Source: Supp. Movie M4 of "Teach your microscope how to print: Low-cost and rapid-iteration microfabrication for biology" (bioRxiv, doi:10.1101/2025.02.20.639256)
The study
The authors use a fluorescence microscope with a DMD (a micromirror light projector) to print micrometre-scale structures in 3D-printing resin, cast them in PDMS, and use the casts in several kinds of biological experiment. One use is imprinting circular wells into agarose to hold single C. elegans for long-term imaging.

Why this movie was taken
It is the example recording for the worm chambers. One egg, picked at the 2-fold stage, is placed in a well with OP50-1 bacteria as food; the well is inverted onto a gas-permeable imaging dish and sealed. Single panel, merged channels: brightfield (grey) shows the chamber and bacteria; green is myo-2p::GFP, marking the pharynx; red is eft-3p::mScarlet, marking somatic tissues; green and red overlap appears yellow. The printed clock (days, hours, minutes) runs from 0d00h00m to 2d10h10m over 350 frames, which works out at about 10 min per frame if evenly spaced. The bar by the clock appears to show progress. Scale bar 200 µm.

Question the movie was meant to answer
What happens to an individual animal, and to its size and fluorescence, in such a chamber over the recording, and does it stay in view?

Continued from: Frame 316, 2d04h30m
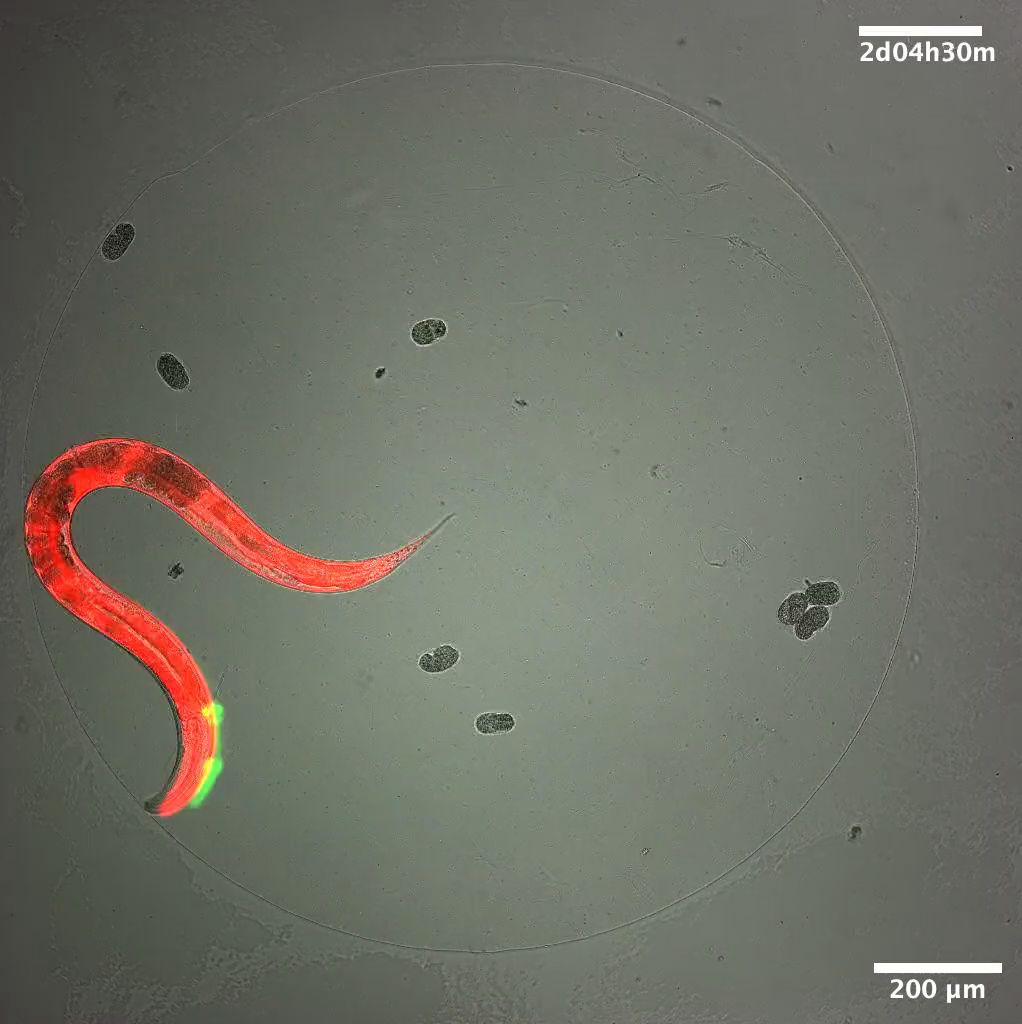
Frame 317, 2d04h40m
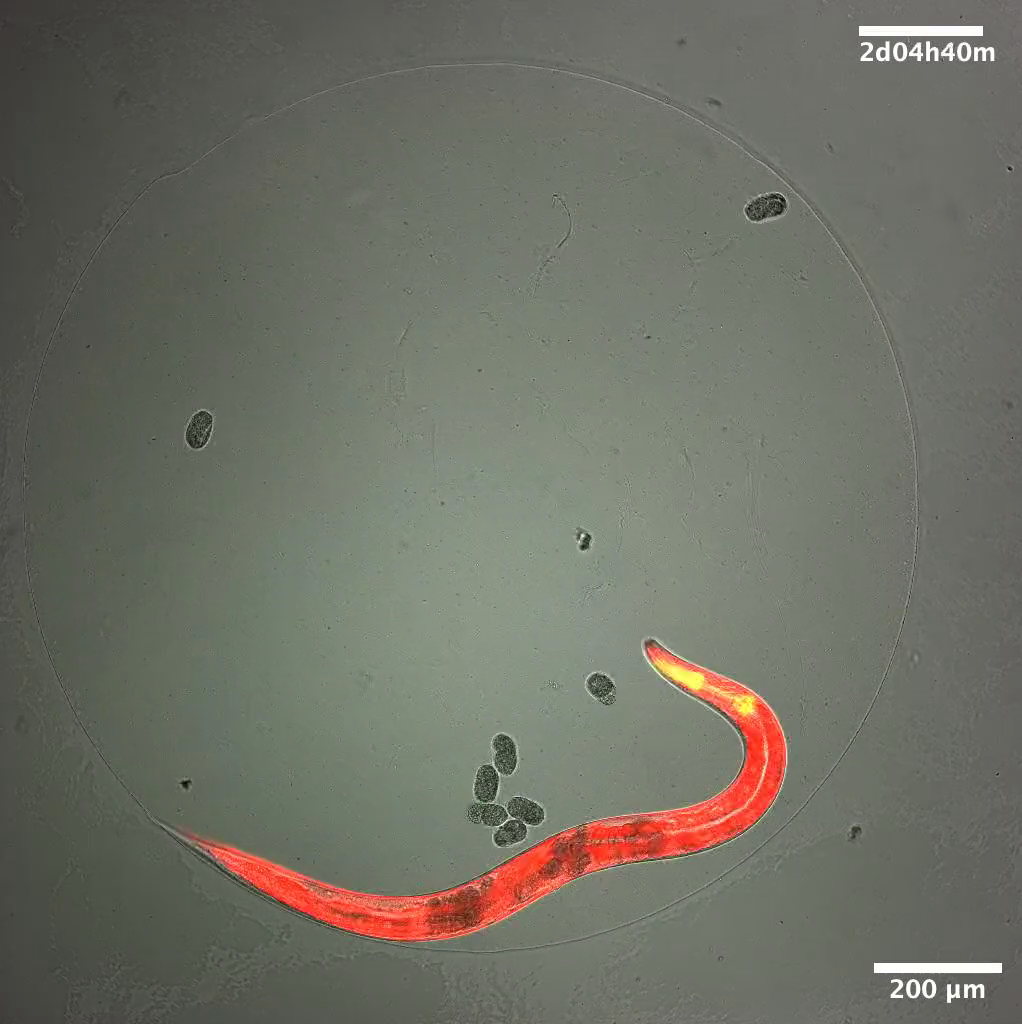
The hermaphrodite is still withholding eggs while it roams: the count stays at eight, so its quiet spell now lasts at least 40 minutes. Granular gaps in eft-3p::mScarlet persist through the mid-body, probably embryos still in the uterus. A pale line running back from the pharynx is probably the gut lumen; its separation from those patches further weakens the gut explanation.

The worm has turned to run along another stretch of wall, and five embryos now lie together beside its mid-body, probably swept there by the moving trunk. myo-2p::GFP lines up with the head this time, while eft-3p::mScarlet is offset at the tail, so here the tail was moving between exposures and the head was nearly still.

Several embryos keep clefts or curved folds, consistent with continued shaping, but none has hatched or shows visible reporter. The adult measures roughly 1350–1400 µm, the length it has held since the food ran out around 2d01h, so growth has stopped, probably for want of food.

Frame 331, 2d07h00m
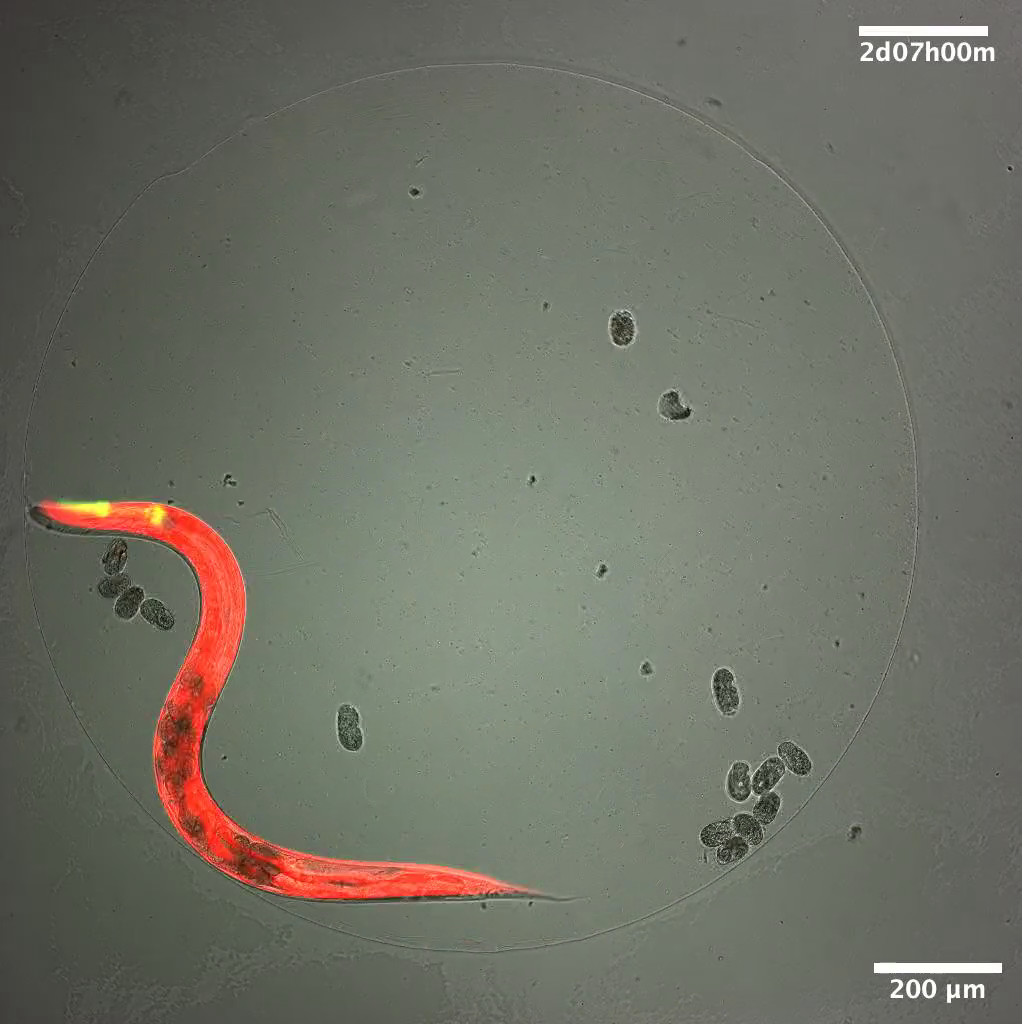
The hermaphrodite has resumed laying in a second burst, so the lack of food had not shut egg release down completely. The count is still about eight at 2d05h10m, nine at 2d05h20m, about 12 by 2d05h30m and 14 or 15 by 2d05h50m, with little clear gain afterwards. A crescent-shaped object could be a damaged embryo or debris. In other work, accumulating unlaid eggs promote the active laying state even without the HSN neurons (PMC5142809), so a filling uterus may have overridden inhibition by food loss. The burst therefore does not rule out starvation as the cause of the earlier pause. Rounded dark gaps in eft-3p::mScarlet still fill the mid-body, so the uterus probably retains embryos.

Several laid embryos now show notches or folded contents, fitting bodies bending and elongating inside their shells, while others still look evenly granular, as expected of a mixed-age brood. None has clearly hatched; at most one has a trace of reporter, too faint to trust.

The adult still crosses the chamber vigorously. Its movement probably sweeps most eggs into a raft by 2d06h40m and scatters them again within 20 minutes. It stays confined at about 1400 µm.

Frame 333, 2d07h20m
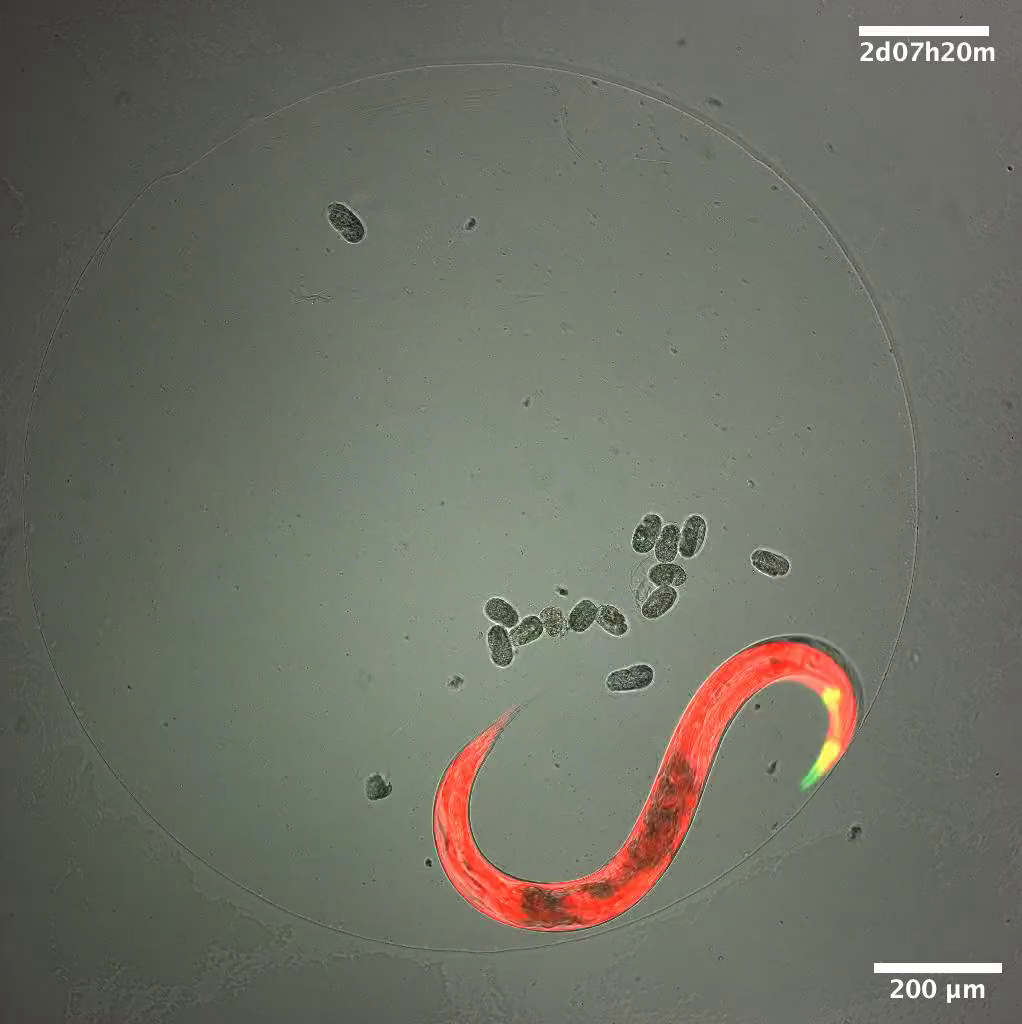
The hermaphrodite has entered another quiet spell, with no net laying: the count stays at about 14 clear eggs plus the crescent-shaped object, which still moves as a separate piece and is probably not a healthy embryo. The supply is not spent. At 2d07h10m, individual rounded, granular outlines can be made out within the dark gaps in eft-3p::mScarlet, in groups spread along the mid-body, the best evidence yet that the uterus holds embryos.

Some laid embryos show lengthwise lines, clearest at 2d07h10m, as if a folded body now fills the shell. This fits continued elongation beyond the earlier notched shape, about seven hours after the first egg was laid. None has clearly hatched, and faint reddish traces in a few are too weak to establish reporter expression.

The adult turns from one wall, crosses toward another and ends in a deep S-bend, its head moving between channel exposures. Its crawling probably re-sorts the eggs into a new loose chain. It shows no clear growth and stays confined.

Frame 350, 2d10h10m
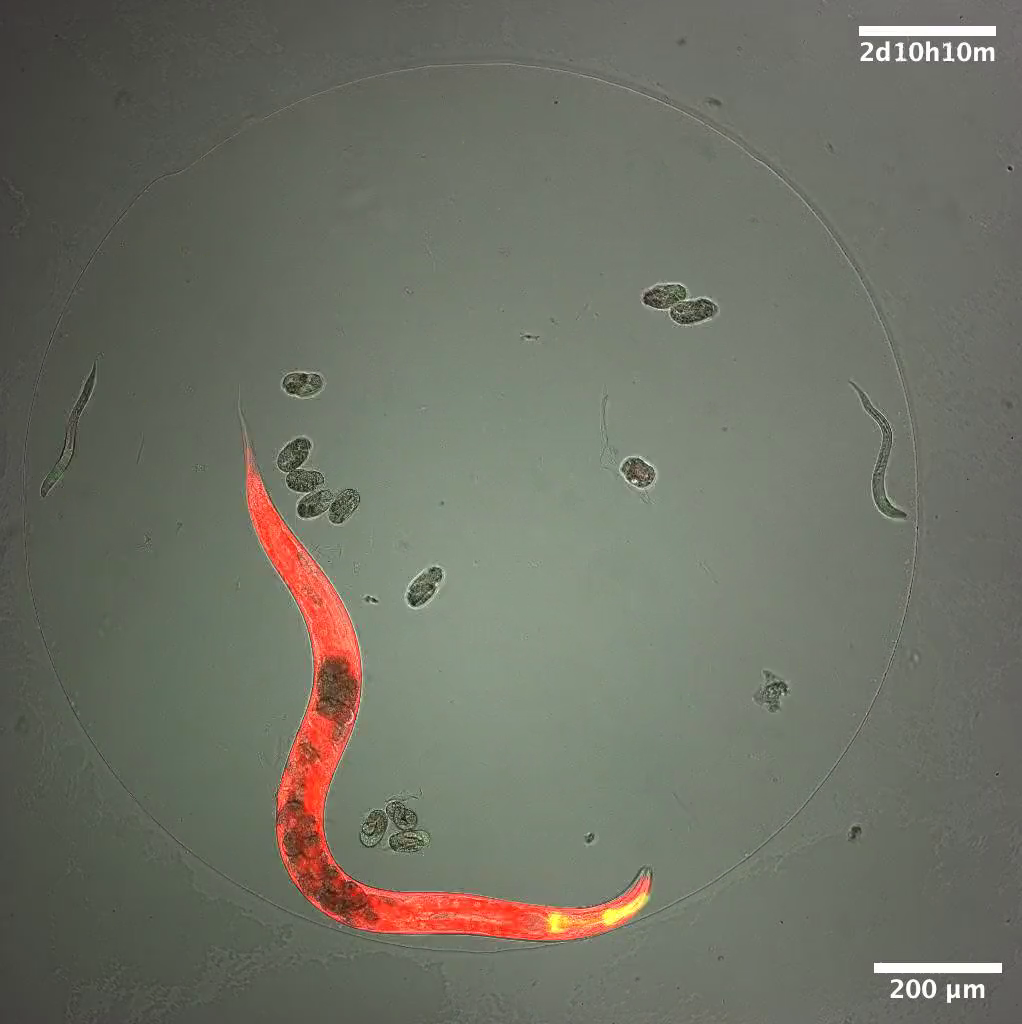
The brood has begun to hatch, completing the cycle from egg to next-generation larva in one chamber. The first larva is free at 2d09h50m, and by 2d10h10m two slender larvae of about 220–240 µm lie near opposite walls, matching the founder's size as an L1. None was apparent at 2d09h40m, about 9.5 hours after the first egg was laid. About 12 embryos remain, and several show folded bodies in their shells.

The embryos have switched on their reporters before hatching. From about 2d08h several show faint patches, and by 2d10h00m one carries myo-2p::GFP at one end and eft-3p::mScarlet at the other, as the founder did late in its shell. A free larva shows faint myo-2p::GFP at its head. All are far dimmer than the mother.

Twelve embryos plus two larvae match the earlier 14, so the hermaphrodite has probably laid nothing for over four hours. Rounded embryos still crowd its uterus. Hermaphrodites retain eggs without food (PMC12002139), so food-dependent retention is likely; carbon dioxide, which also inhibits laying (PMC5142809), is another possibility in a sealed well.

The founder still crawls vigorously at about 1400 µm, with strong reporters, and stays confined to the end.

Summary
The chamber carries one *C. elegans* hermaphrodite from egg to next generation. Both reporters were faintly visible inside the shell from about 1h, and the embryo hatched between 0d02h30m and 0d02h40m. The larva grew from about 230 µm to 1010 µm by 1d12h40m, presumably by pumping OP50-1 through its pharynx, though pumping was never resolved. Growth halted near 380, 575, 800 and 1070 µm, usually with a straighter body, at times that fit the four moults at 25 °C (PMC9170734). A probable cast cuticle appeared after the last halt, about 1d17h30m. The adult reached about 1350–1400 µm by 2d01h and then stopped growing. Dark mid-body gaps in eft-3p::mScarlet came to look like embryos in the uterus.

Self-fertilisation made reproduction possible in isolation. The first egg was seen at 2d00h10m, a burst made six by 2d01h30m, and a second brought about 14 by 2d05h50m. Grazing and dispersal nearly exhausted the bacteria by 2d01h40m. Laid embryos took on notched, then folded shapes, several showed reporter from about 2d08h, and L1-sized larvae were free at 2d09h50m (one) and 2d10h10m (two).

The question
The movie answers this clearly for confinement and growth, in this one animal. The founder stays in the well from egg (0d00h00m) through late larva (1d12h40m) to egg-laying adult (2d00h10m to 2d10h10m), lengthening about sixfold after hatching. For fluorescence it answers partly: myo-2p::GFP and eft-3p::mScarlet appear just before hatching and persist, and mScarlet strengthens as the body thickens, levelling off around 1d21h. Tissue thickness, focus, embryos filling the uterus and head movement between exposures prevent reading this as reporter amount per cell. Moults are inferred from growth and posture; pumping is not resolved. Food loss and progeny also end the simple "one fed animal" condition in the last nine hours or so.

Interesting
First, the hermaphrodite laid in bursts separated by gaps of an hour or more, then stopped for over four hours while embryos crowded its uterus. Starvation-linked retention seems likely (moderate confidence), because food was nearly gone and worms retain eggs without it (PMC12002139). The second burst came after depletion, perhaps because unlaid eggs themselves promote laying (PMC5142809); carbon dioxide in the sealed well could also contribute. Replenishing bacteria, with HSN or vulval-muscle calcium imaging, would test this.

Second, the pharynx only about doubled, from 90 to 170 µm, while the body grew sixfold, so its share fell from over a third to about 12%. I am confident of the trend. A study of hundreds of animals with these reporters found that the pharynx adds a near-constant volume per larval stage and is coupled in both directions to body growth, partly through *yap-1* (PMC10661912). Here the trunk still grew by roughly a quarter after the last moult while the pharynx hardly changed; following fed adults would test whether that coupling ends at adulthood.

Third, freshly laid embryos are dark despite a bright mother, yet both the founder and its brood light up late inside the shell. Silencing in the mother's germline followed by the embryo's own expression would explain this, but display scaling may hide weak signal (moderate confidence). Raw-intensity imaging and single-molecule RNA detection through embryogenesis would separate these.

